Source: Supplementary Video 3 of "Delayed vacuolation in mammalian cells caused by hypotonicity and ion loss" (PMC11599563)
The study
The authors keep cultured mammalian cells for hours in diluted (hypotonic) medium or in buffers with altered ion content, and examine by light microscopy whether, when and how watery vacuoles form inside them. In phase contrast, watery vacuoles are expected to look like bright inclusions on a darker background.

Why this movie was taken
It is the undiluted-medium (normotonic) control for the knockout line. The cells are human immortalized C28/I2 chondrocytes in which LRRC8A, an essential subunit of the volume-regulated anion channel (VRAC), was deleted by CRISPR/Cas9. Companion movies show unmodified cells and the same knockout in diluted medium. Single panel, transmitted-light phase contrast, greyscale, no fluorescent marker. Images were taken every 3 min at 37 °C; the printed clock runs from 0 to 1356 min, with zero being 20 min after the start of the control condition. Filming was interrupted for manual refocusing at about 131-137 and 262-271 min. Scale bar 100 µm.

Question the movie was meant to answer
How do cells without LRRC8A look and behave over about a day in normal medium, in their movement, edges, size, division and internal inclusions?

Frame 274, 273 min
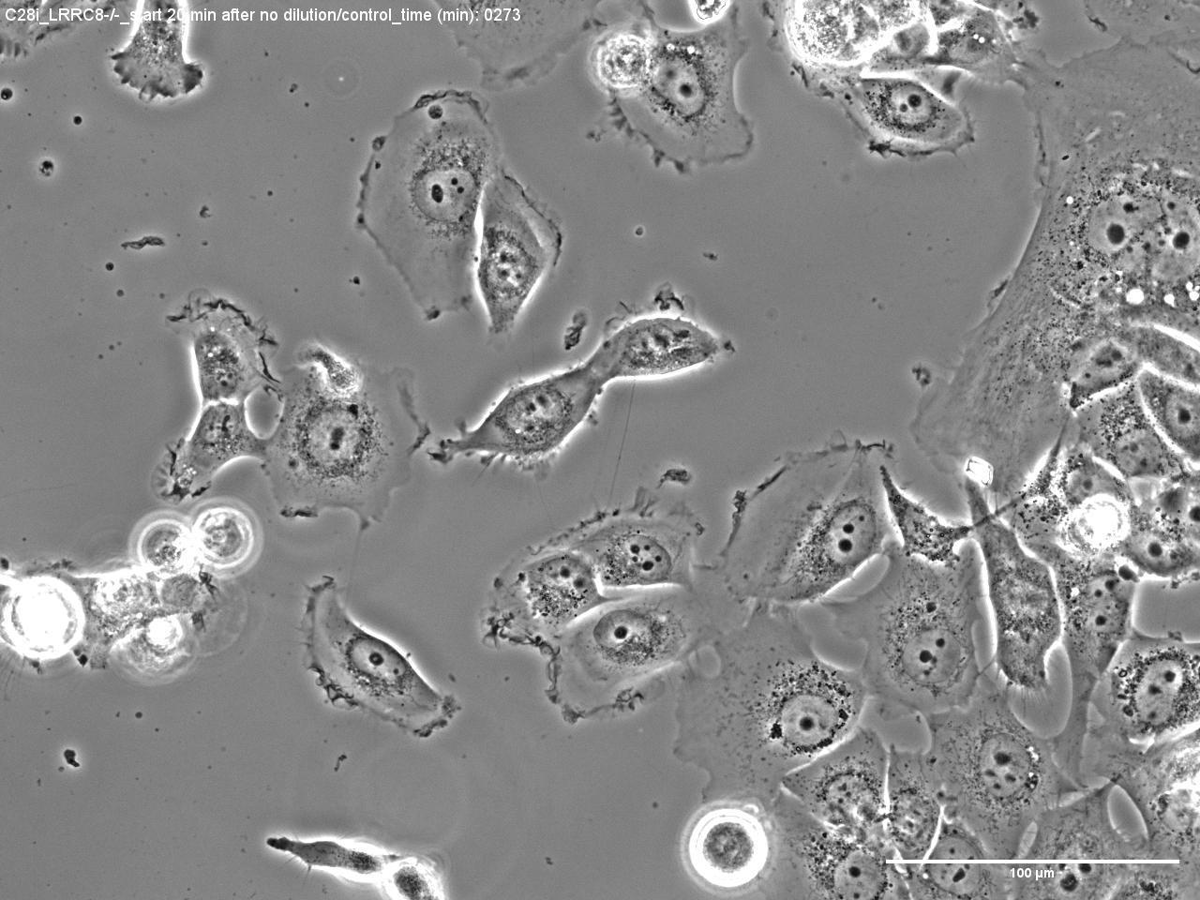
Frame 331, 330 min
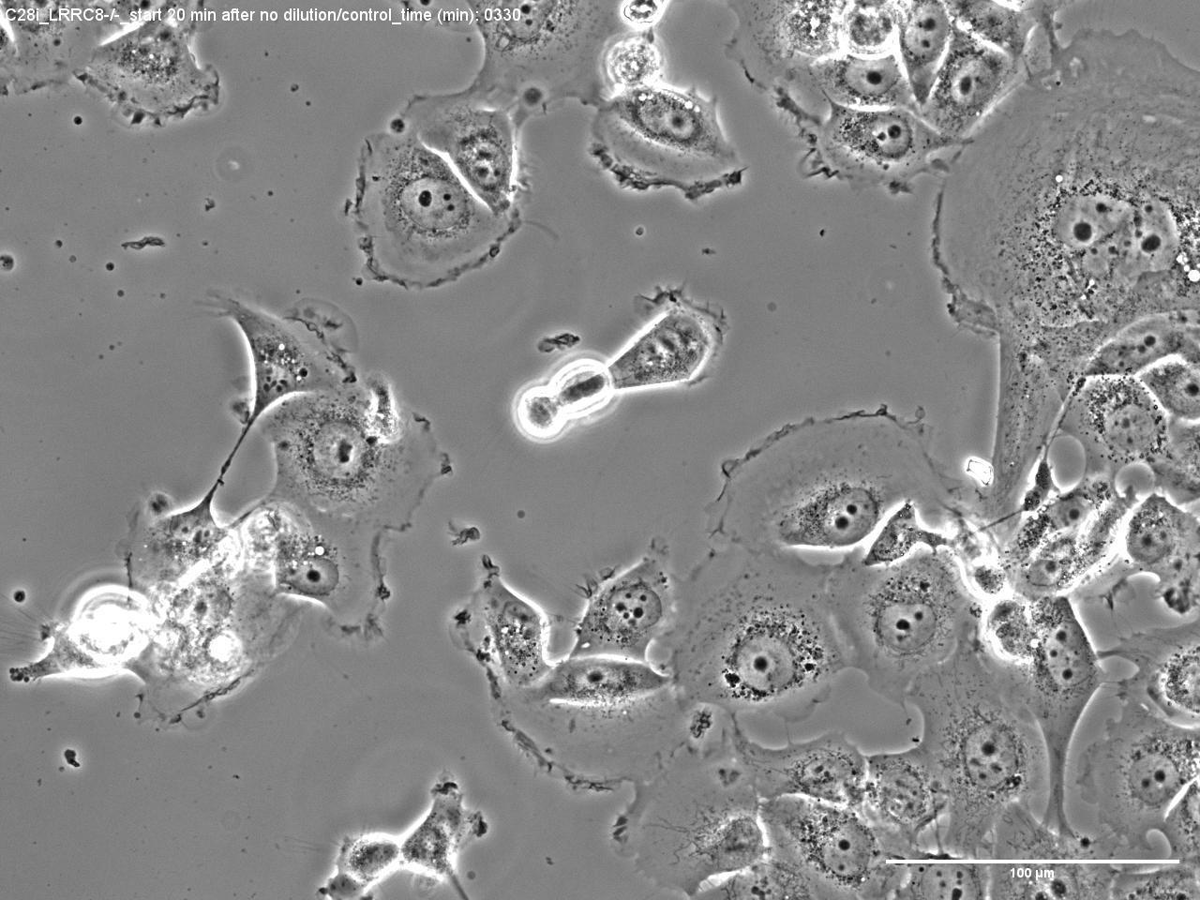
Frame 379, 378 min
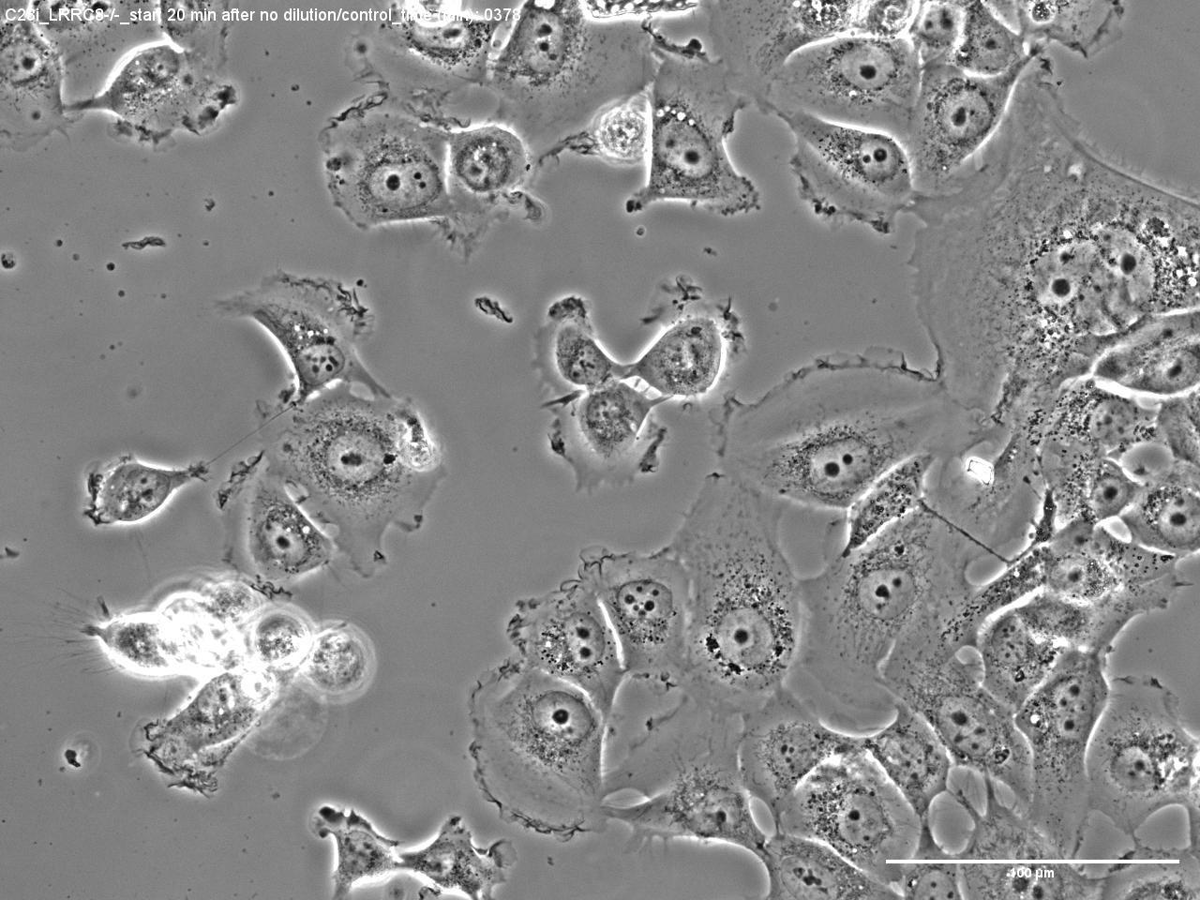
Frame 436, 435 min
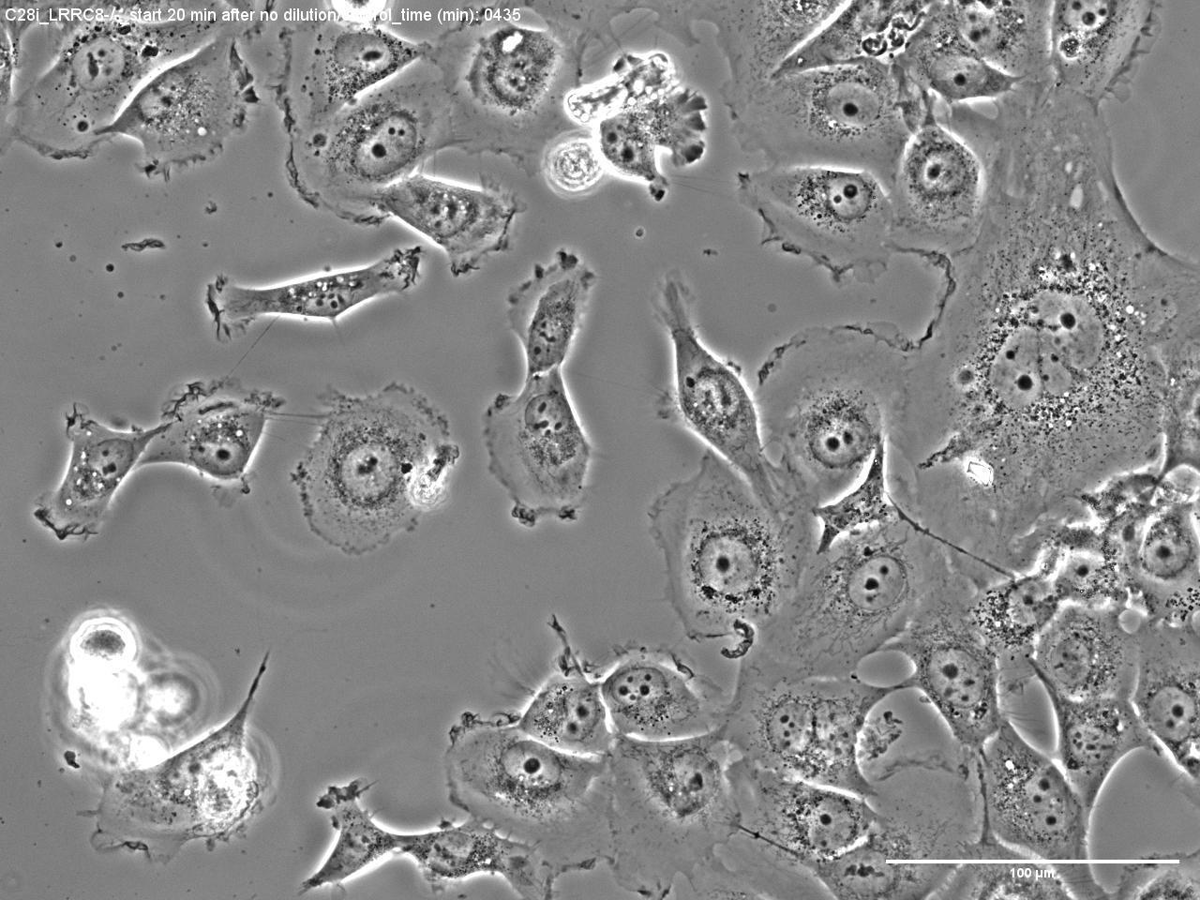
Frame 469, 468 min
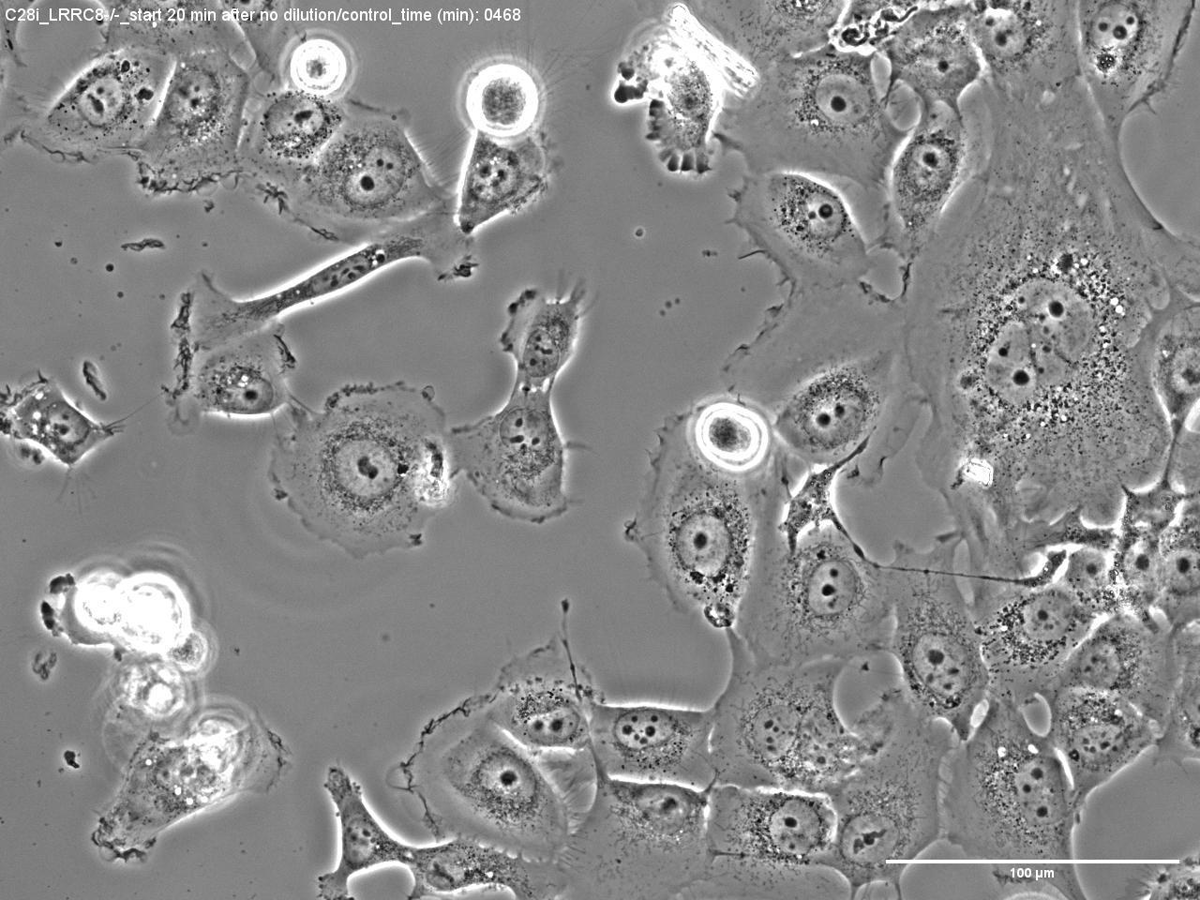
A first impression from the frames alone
A non-dividing cell seems to turn clockwise about its nucleus, with outer cargo going further than inner cargo. Seen in sampled close-ups: the refractile body lies above the nucleus at 273 min, right at 435, lower right at 581, below at 736, lower left at 852, left at 1046, upper left at 1084, above at 1162 and upper right by 1239-1356. That is more than one full turn with little or no reversal. The dark perinuclear granule also moves clockwise: lower left (38-77), left (116-154), upper left (193-201), right (348-507), below (828-1046), lower left (1084-1356). Between 435 and 1356 min the outer body covers clearly more angle than the granule. Established: isolated discoid cells can show chiral actin swirling and nuclear rotation. Inference: one chiral cortical or lamellar flow, stronger at the edge, turns both. The notes read the body's late path only as inward transport.

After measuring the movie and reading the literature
Nucleus and attached debris turn clockwise together
In 1 of about 32 knockout cells followed, a large round one, the nucleus, the material around it and a scrap of debris that had stuck to the cell all turned clockwise for most of a day, much as already described for isolated gut epithelial cells.

One large round knockout chondrocyte stays in view all day without dividing, and a refractile scrap circles its nucleus. The cause of this turning cannot be tested here: there is no actin label, no drug, no stated image handedness and no matched set of discoid cells.

What is seen is firm for this one cell. The scrap turned 434 degrees clockwise on screen from 274 to 1357 min, never backing up more than 7 degrees, and nucleus movement worked against it. It is one object throughout. A dark granule by the nucleus also went clockwise, 407 degrees from the first frame but only about 200 after 274 min. So the first reader's observation stands.

The explanation stands only in part. The nucleus itself turned about 820-1040 degrees, whether read from its nucleolus or from the nucleoplasm alone. A more restricted search gave only 450-610 degrees. Between 304 and 589 min the nucleus turned 591-788 degrees, the scrap about 97, and the granule about 60. That is not one flow that strengthens outward. Yet after 589 min the scrap covered 284 degrees against about 200-225 for the nucleus, and at 589-700 min they went opposite ways. The parts share a direction overall but are loosely coupled. Texture around the nucleus turned about 400 degrees and outer texture about 270-320, approximate values.

The scrap began outside: it appears beyond the cell edge at 193 min and is then contacted, lies at or past the edge at 865-1000 min, and is later drawn inward. Debris riding on the upper surface is the plain reading, but inferred. A touching neighbour did not drive it: it slowed during contact and sped up afterwards.

Chirality is not shown. Of 30 other distinct nuclei followed over 3 h in this movie, 16 turned net clockwise and 14 the other way; among turns over 90 degrees it was 7 to 2, too few to decide. One counter-clockwise nucleus is clear by eye. Neither parental movie showed a comparable turn, but they lack matched discs, so no genotype effect is claimed.

The passages, supplement text and supplement figures read do not report it. The closest paper describes isolated round Caco-2 cells whose nucleus, cytoplasm and surface beads turn clockwise, with beads also moving inward. This is a well-measured single case of a known behaviour in another cell type.

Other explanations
1. Achiral rotation, direction set by chance or neighbours (about 25%). For: 16 clockwise against 14 counter-clockwise among 30 other distinct cells; one clear counter-clockwise nucleus (about -120 deg by its nucleolar pattern). Against, weakly: among turns over 90 deg, 7 clockwise and 2 counter-clockwise (one of the 7 is unreliable; too few to decide), and outer texture is clockwise in 23 of 33 tracks, mean 4.6 deg/h (includes repeat tracks).
2. Neighbour pushes or drags the body (under 10% as whole cause). Contact at 922-985 min, yet it turned only 43 deg at 860-991 min, then 125 deg at 991-1171 min without visible contact.
3. Nucleus displacement or plain inward transport (under 10%). Nucleus motion subtracts angle; inward passage can explain much of 991-1171 min, not the roughly 290 deg before.
4. Drift, splice or swapped particles (under 2%). No common rotation in other cells; objects continuous.
5. Effect of LRRC8A loss: no evidence; 1 cell, no matched parental disc.

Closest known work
PMC12387757 (eLife 2025; opened at relevant passages). Isolated circular Caco-2 cells: nucleus rotates clockwise viewed from above, about 50 deg/h, none counter-clockwise; cytoplasm circulates; beads on the dorsal membrane both rotate and move inward; F-actin drugs stop nuclear rotation; in SMIFH2-treated cells chance debris circulated about three times faster than the nucleus. Same: round cell, nucleus, cytoplasm and surface cargo turning together, inward cargo, mean nuclear rate (about 59 deg/h here). Left as new: a chondrocyte line (LRRC8A knockout), stop-start turning, and a period when the nucleus outran the surface cargo. n = 1, handedness unverified.
Not opened, abstract openings only: PMC6432717 (chiral actin swirling in confined fibroblasts); PMC6237597 (nuclear rotation in Caco-2 monolayers); PMC10942803 (C2C12 organelle positioning); PMC6600467 (LRRC8/VRAC and migration). Searches for chondrocyte rotation or chirality and for LRRC8A with rotation found no match.

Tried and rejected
Static debris as drift reference: tracker lost it. Capped polar correlation of the nucleus: under-read fast turning, replaced by a check. Cell at (683,525), +413 deg, as a second case: one round nucleolus, and its perinuclear granules moved counter-clockwise. Long-axis reading after 1000 min: nucleolus too round (elongation 1.12). First flow script for other cells returned nothing, rerun as a check. My first count of 17 against 17 tracks contained repeats; corrected to 16 against 14 distinct cells. My first wording, that angular motion is always greatest at the centre, was narrowed: after 589 min the body outran the nucleus.

